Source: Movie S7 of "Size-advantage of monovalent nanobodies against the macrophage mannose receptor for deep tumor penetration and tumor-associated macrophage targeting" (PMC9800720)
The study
The authors inject fluorescent anti-MMR nanobodies, monovalent or bivalent, into mice and use intravital microscopy to follow them in blood and tissue of tumor, healthy muscle and liver. MMR is found on some tumor-associated macrophages.

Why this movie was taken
It is the tumor recording with the monovalent nanobody alone, without unlabelled bivalent nanobody given beforehand. An anaesthetised C57Bl/6 mouse carries a 3-week MN/MCA1 fibrosarcoma in the hind leg, exposed for two-photon imaging. FITC-dextran (2000 kDa, i.v.) marks the blood vessels; Cy5-labelled nanobody is injected i.v. about 20 s after recording starts. The colours are not stated; from the frames, green is taken as FITC-dextran and red as Cy5 nanobody, with overlap yellow to orange. Single panel, probably a projection of Z-stacks, about 17.8 s apart; printed clock (min:s) 00:00 to 11:34. Scale bar 100 µm.

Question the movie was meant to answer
Where is the nanobody signal seen in the tumor, inside and outside the vessels, and how does it change over time?

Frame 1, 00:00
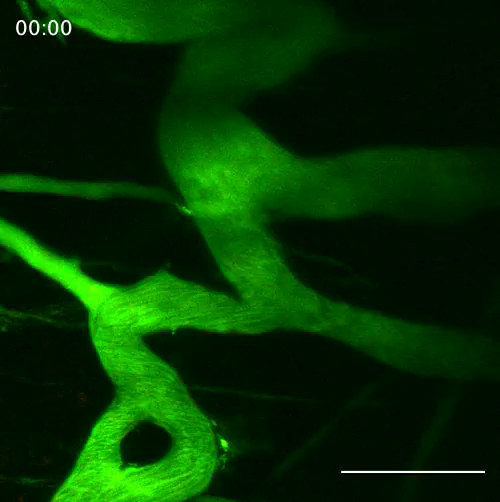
The tumor is perfused but has not yet received nanobody, so this is the baseline. FITC-dextran fills wide, winding vessels, roughly 30-60 µm across, that branch at uneven calibre and loop around a small island of tissue. Such irregularity is common in tumor vasculature, though one field cannot exclude host venules at the tumor margin. Fine streaks within the lumens probably come from blood cells, which exclude dextran, moving during the scan, so blood is likely flowing. The dimmer segments probably lie deeper or out of focus.

At 2000 kDa, dextran is largely held in by the vessel wall, and the dark surrounding tissue shows no widespread leak. A few bright deposits hug the wall beside the loop; they could be perivascular cells that have taken up dextran, or autofluorescence. Macrophages are not labelled here, so MMR-positive cells cannot yet be identified.

A monovalent nanobody, about 15 kDa, should cross the endothelium far more readily, bind MMR on accessible macrophages, and be cleared from blood by the kidney within minutes to hours. The experiment therefore tests how circulating supply, extravasation and cellular retention unfold. Cy5 is virtually absent, apart from faint specks that predate injection and must be background, so later signal can be attributed to the nanobody.

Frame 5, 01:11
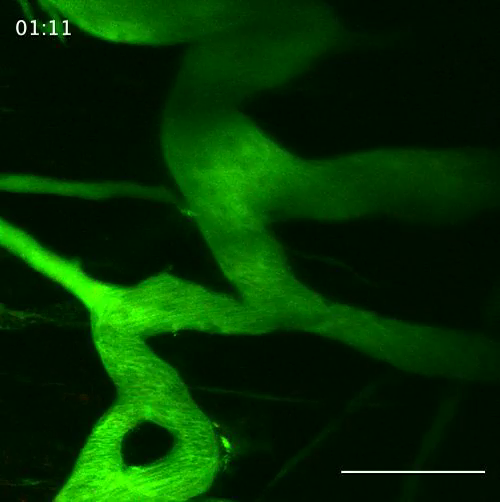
The tumor vessels keep carrying blood, but nanobody has not visibly reached them: no clear Cy5 signal rises above background in the lumens, along the walls or in the tissue. This is informative because injection was planned for about 20 s, and a mouse's blood recirculates within several seconds, so a prompt bolus should already have mixed through the plasma. The study's companion recordings checked, in tumor and healthy muscle, likewise show no Cy5 bolus at this clock time. A delay shared by different mice and tissues probably reflects how injection was timed against the clock, rather than poor perfusion of this tumor or one slow injection. Cy5 too dilute to show against the bright FITC-dextran is a weaker alternative. The dark tissue argues against a large, early accumulation of nanobody outside the vessels, where no dextran would mask it.

The fine luminal streaks persist and change in detail between scans, supporting continued flow, while vessel calibre stays steady. Dextran remains confined over this minute, so the walls show no gross leak. The wall-side deposits hold their places, consistent with stationary perivascular material or cells.

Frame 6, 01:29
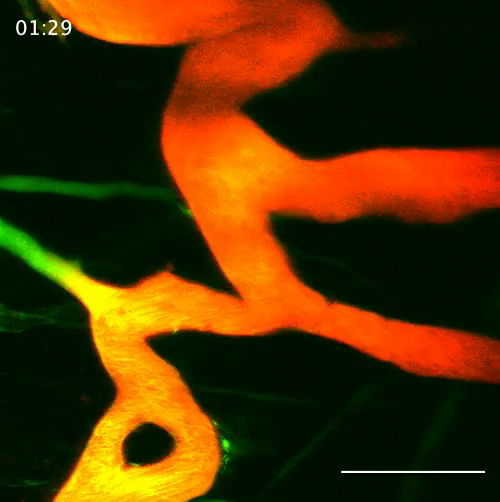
The nanobody bolus has now reached the tumor circulation: within one scan interval, Cy5 goes from undetectable to strong in all the wide vessels, including the loop. Convection by flowing blood explains this speed, and so abrupt a rise argues against earlier Cy5 simply being too dilute to see. The companion recordings checked fill at the same clock time, so delivery was probably prompt once the injection was given. The Cy5-to-dextran ratio varies between segments, but probably reflects depth, dim dextran and Cy5 reaching the display limit rather than real concentration differences.

Several thin vessels still contain only dextran. In the narrow side vessel near the loop, Cy5 enters from the junction with the wide network and fades over about 35 µm toward the far end. If flow carried that front, blood would be running outward from the network; a tributary with late arrival should instead fill from its far end. A vessel at a depth scanned just before the bolus could look the same, and in the companion recording of a pretreated tumor some vessel margins also lack Cy5 in the bolus scan.

Cy5 stops at the vessel edges and the tissue stays dark, so no extravasation is detectable yet. The wall-side deposits beside the loop show no clear Cy5 gain, giving no sign that they bind nanobody so far.

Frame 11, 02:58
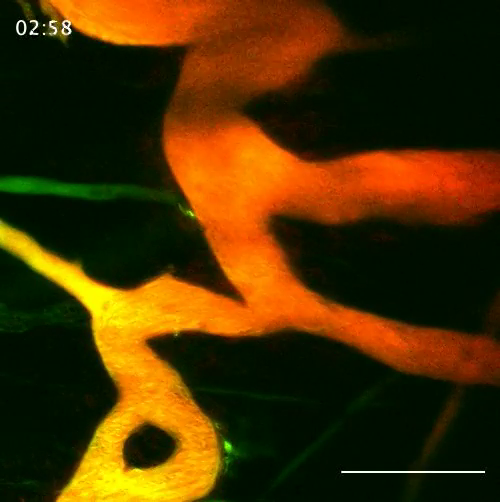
The circulating nanobody is already falling from its first peak while the first of it crosses into tumor tissue. Cy5 weakens relative to dextran, seen most clearly in the two dimmer outgoing branches; the brightest vessels sit at the display limit, which hides any early fall there. Mixing of the bolus, escape into tissues and the start of renal filtration probably contribute. In other tumor-bearing mice, anti-MMR nanobody alone is also taken up in an MMR-dependent way by liver and spleen (PMC8132149), another likely sink.

The narrow side vessel near the loop filled within one scan, and a faint thin vessel beyond the lower branch gained Cy5 soon after, consistent with slightly later arrival. Another narrow vessel, ending near the trunk, still holds dextran with at most a trace of Cy5 after about 90 s. Since 01:46 a cell-sized, dextran-excluding body, probably a blood cell, has moved about 40 µm along it, away from the trunk. Its contents are therefore moving, but very slowly, and without nanobody-bearing plasma behind them.

Faint Cy5 rises beside the wide vessels from about 02:04, within a minute of the bolus, with no matching dextran rise, so this is probably size-selective extravasation. The signal is patchy from the start, with a few near-cell-sized spots in the forks, although too dim to separate cells from fluid pockets. The wall-side deposits still lack clear Cy5, so macrophage binding remains unproven.

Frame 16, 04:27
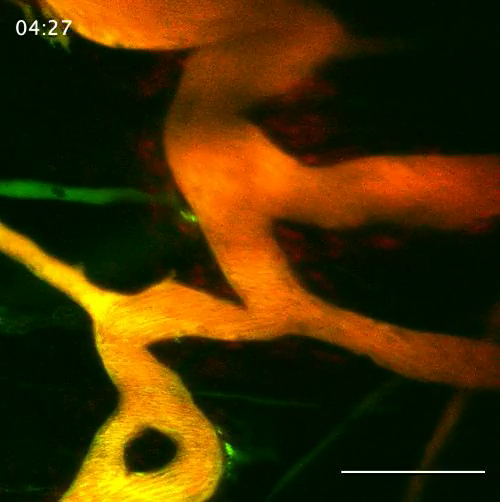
Nanobody is now leaving the blood and collecting in the tumor tissue while its plasma level keeps falling. The faint perivascular Cy5 noted earlier strengthens gradually into separate clumps, many about 10-20 µm across, beside the upper trunk and in the forks of the wide branches. Dextran does not rise at these clumps, which supports size-selective extravasation rather than gross leak. A faint, broad band in the dextran channel has brightened beside the narrow side vessel with very little Cy5. Dextran leaking there should have brought more nanobody with it, so this is more likely a fibre entering focus as the field drifts. Freely diffusing nanobody should form a smoother halo, so the fixed, cell-sized patches probably mark binding to perivascular macrophages. Pockets of interstitial fluid remain possible, since MMR and macrophages are not labelled independently and plasma still supplies nanobody.

Accumulation is uneven: the island inside the loop stays dark, perhaps from local differences in permeability or in accessible MMR-positive cells. The dextran-rich wall deposits still lack clear Cy5.

In the nanobody-free narrow vessel, the body that entered from the trunk end has moved about 25 µm farther but is slowing, covering only about 10 µm of this in the last minute. Passive drift in a flow that is dying away fits this better than steady leukocyte crawling, though neither is excluded.

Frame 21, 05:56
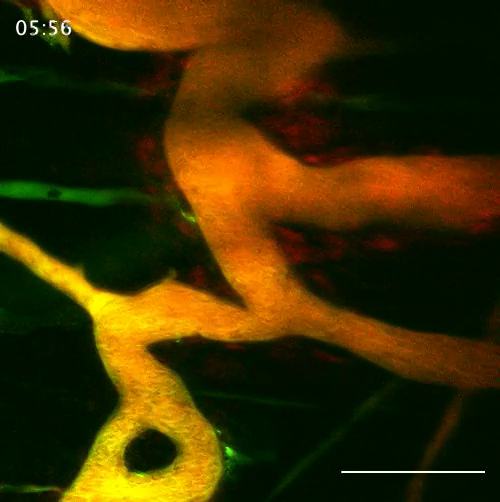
The tumor tissue keeps accumulating nanobody while the blood loses it. The Cy5 clumps in the forks and beside the upper trunk brighten slowly in place, and a flattened one against the wall of the upper branch now stands out. Meanwhile, plasma Cy5 declines gently relative to dextran. These opposite trends favour retention, probably by MMR on perivascular macrophages. Trapped interstitial nanobody is not excluded, because plasma may still be the richer source and fluid can fill with a lag. Dextran does not rise with Cy5 at the clumps, and the loop's island remains dark.

The dextran-only narrow vessel still lacks clear nanobody about 4.5 minutes after the bolus, and its dark body has almost stopped, advancing only about 3 µm. A small protein should diffuse far along an open lumen in that time. The body's earlier travel shows that the vessel's contents could move, so it probably draws on plasma with no nearby open connection to the nanobody-filled vessels, and that flow has now run down.

Thin dextran-only streaks appear abruptly near the upper vessels in the last scans, together with a small jump of the field, so a depth shift probably brings them into view. Well-perfused capillaries should carry Cy5 by now, so these too are probably poorly perfused.

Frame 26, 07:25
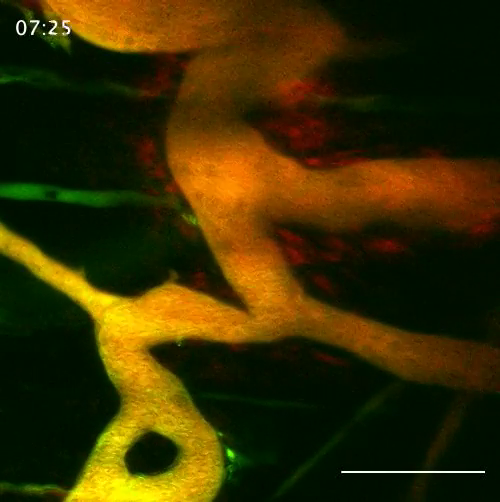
The tumor is now concentrating nanobody in discrete perivascular cells, probably macrophages, while the plasma supply keeps running down. Cy5 in the fork clumps and beside the upper trunk rises gradually and stands out as rounded or elongated bodies with dark gaps between them. A flattened one under the lower right branch becomes clearer too, while Cy5 keeps slipping relative to dextran in the wide vessels and fades in the thin vessel beyond that branch. A slight focus shift may add some sharpness.

A free 15-kDa protein should cross 10-20 µm in seconds, so gaps that persist for minutes weaken the fluid-pocket explanation and favour binding. MMR is endocytic, so some nanobody may already be inside cells, but these frames cannot show that, nor prove MMR specificity without a non-binding control.

The clumps stay in place without matching dextran spread, and the loop's island remains dark. The isolated narrow vessel still lacks nanobody, its trapped body essentially stationary.

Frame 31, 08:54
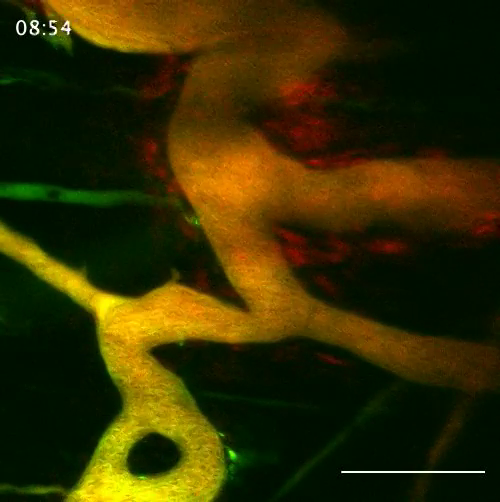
The perivascular cells hold and slowly add to their nanobody while the blood supply continues to run down. The clumps in both forks and the flattened body under the lower branch gain Cy5 gradually and keep their places, while plasma Cy5 slips further relative to dextran. The brightest clumps now look roughly as strong in Cy5 as the dimmer vessel segment next to them. If depth is not misleading, that favours concentration by binding, because passively filled fluid pockets should not exceed plasma. Part of the sharper outline may be a small focus shift, which would also explain the fading dextran streaks near the upper trunk.

Labelling stays mostly within about 50 µm of the wide vessels, and tissue around the loop remains nearly dark. Bound cells may intercept nanobody before it spreads deeper, or MMR-positive cells may simply cluster there. Dextran still shows no matching leak, and the isolated narrow vessel remains free of nanobody, with its trapped body still.

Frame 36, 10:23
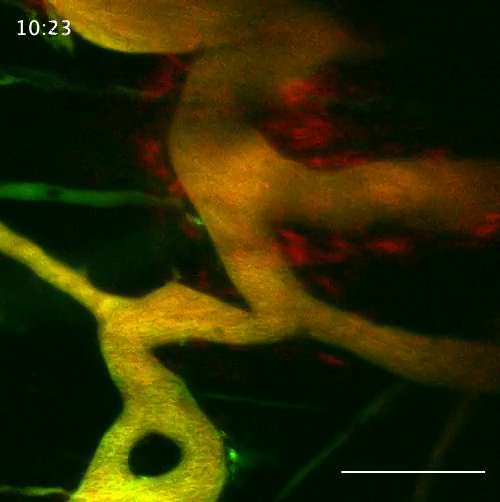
The tumor's perivascular cells are holding their nanobody while the plasma pool drains, so tissue and blood continue to diverge. Plasma Cy5 slips by roughly 15% in the wide vessels, more than dextran does, and the thin vessel beyond the lower branch fades further. Steady renal filtration probably drives much of this. Capture by MMR-rich organs probably adds to it: in the companion recording of a tumor whose host first received unlabelled bivalent nanobody, plasma Cy5 falls more slowly, although that is a different animal. Most clumps in both forks stay at least as bright and keep their positions. The one against the trunk in the lower fork stands out most, and its Cy5 now slightly exceeds that of the dim branch segment beside it.

Easily exchanging fluid should start following plasma down, so this strengthens the case for binding, and perhaps internalisation, although plasma is still supplying nanobody. A few clumps seem to have dimmer centres, perhaps nuclei surrounded by labelled membrane or cytoplasm, but this is near the resolution limit. A Cy5-rich patch persisting over the trunk beside the lower fork is probably a labelled cell above or below the vessel.

The loop's island and isolated vessel remain without visible nanobody, and dextran shows no new leak.

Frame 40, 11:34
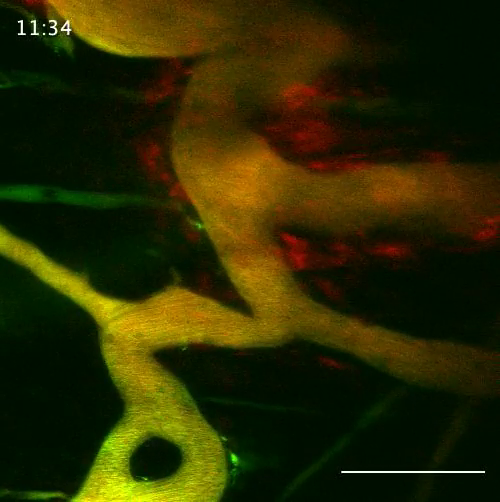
The perivascular cells end the recording still loaded with nanobody, about ten minutes after the bolus, while circulating nanobody remains but continues its slow decline. Cy5 in the clumps in both forks and along the trunk's opposite wall is maintained or slightly stronger, whereas plasma Cy5 changes little over this minute, slipping only slightly relative to dextran. Early uptake has thus given way to slow accumulation and retention, probably through MMR binding on macrophages, with any internalisation unseen. Receptor specificity would need a non-binding nanobody or MMR-deficient tissue.

The dimmer centres suggested as nuclei are less distinct now, so that reading is weakened. The finer luminal streaks in this last scan could reflect image processing and do not establish a change in flow.

Dextran still shows no matching leak. The loop's island remains unlabelled despite adjacent nanobody-filled blood, so vessel proximity alone does not determine uptake. The isolated vessel still excludes nanobody, its trapped body nearly motionless.

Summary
Blood flow brings the nanobody to the tumor, the vessel wall sieves by size, and perivascular cells, probably macrophages, retain what crosses. At 00:00 FITC-dextran filled wide, irregular vessels and Cy5 was essentially absent; it was still undetectable at 01:11. By 01:29 nanobody filled the wide network while tissue stayed dark; the companion recordings checked fill at the same clock time, so the delay was probably in the protocol. Faint, patchy perivascular signal began by about 02:04, and by 04:27 it had become stationary, cell-sized clumps. These brightened through 08:54, then mostly levelled off, with a few still slightly rising at 11:34. Plasma Cy5 meanwhile fell to roughly a third of its peak in vessels below the display limit. Renal filtration, distribution and MMR-dependent uptake by organs such as liver and spleen (PMC8132149) probably drive this. Dextran did not rise at the clumps, so a small protein crossed where a 2000-kDa polymer did not. Tissue gaining nanobody while blood loses it favours binding, probably to MMR, over passive filling. Labelling was patchy, almost all within about 40 µm of the wide vessels, and the loop's tissue island stayed dark throughout.

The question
Nanobody appears first inside the vessels, abruptly at 01:29, and then declines gradually there without disappearing by 11:34. Outside, faint signal from about 02:04 becomes discrete clumps by 04:27, strengthening through 08:54 and persisting at 11:34, mainly in the vessel forks and along the upper trunk. The movie answers where and when clearly for this one field. It answers only partly what the extravascular signal is: macrophage identity, MMR specificity and internalisation are not shown. In the companion tumor given unlabelled bivalent nanobody, plasma Cy5 falls more slowly, and tissue signal is fainter in its brightest spots, more evenly mottled and still rising at the end. Labelling is thus changed but not abolished; one field per condition, with unknown display scaling, cannot settle specificity. Healthy muscle also shows cell-sized Cy5 bodies near capillaries, so such uptake is not unique to tumor.

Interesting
1. One narrow vessel holds dextran but never clearly gains nanobody. A cell-sized body enters it near the trunk at 01:46, travels about 65 µm by 04:27 while slowing, then almost stops. Slow flow dying away in a vessel cut off from fresh plasma is likely; a lymphatic that collected dextran, or a crawling leukocyte that arrested, is less so. I am confident of the motion and of the lack of clear nanobody filling, less of the cause. Test: endothelial, lymphatic, leukocyte and platelet labels, plus a second vascular tracer and line scans.

2. Uptake clusters around the upper vessels but is nearly absent beside the loop, despite nanobody-filled blood. Macrophage placement, wall permeability or imaging depth could differ. The pattern is clear here, the cause unknown. Test: MMR, macrophage and endothelial staining of the same field, with a non-binding nanobody.

3. Dextran-bright deposits beside the loop show no clear Cy5 of their own. MMR can bind dextran, so these might be macrophages whose receptors are occupied or internalised; dextran uptake by other routes or autofluorescence is equally plausible. Confidence is low. Test: image without dextran, then stain for MMR.

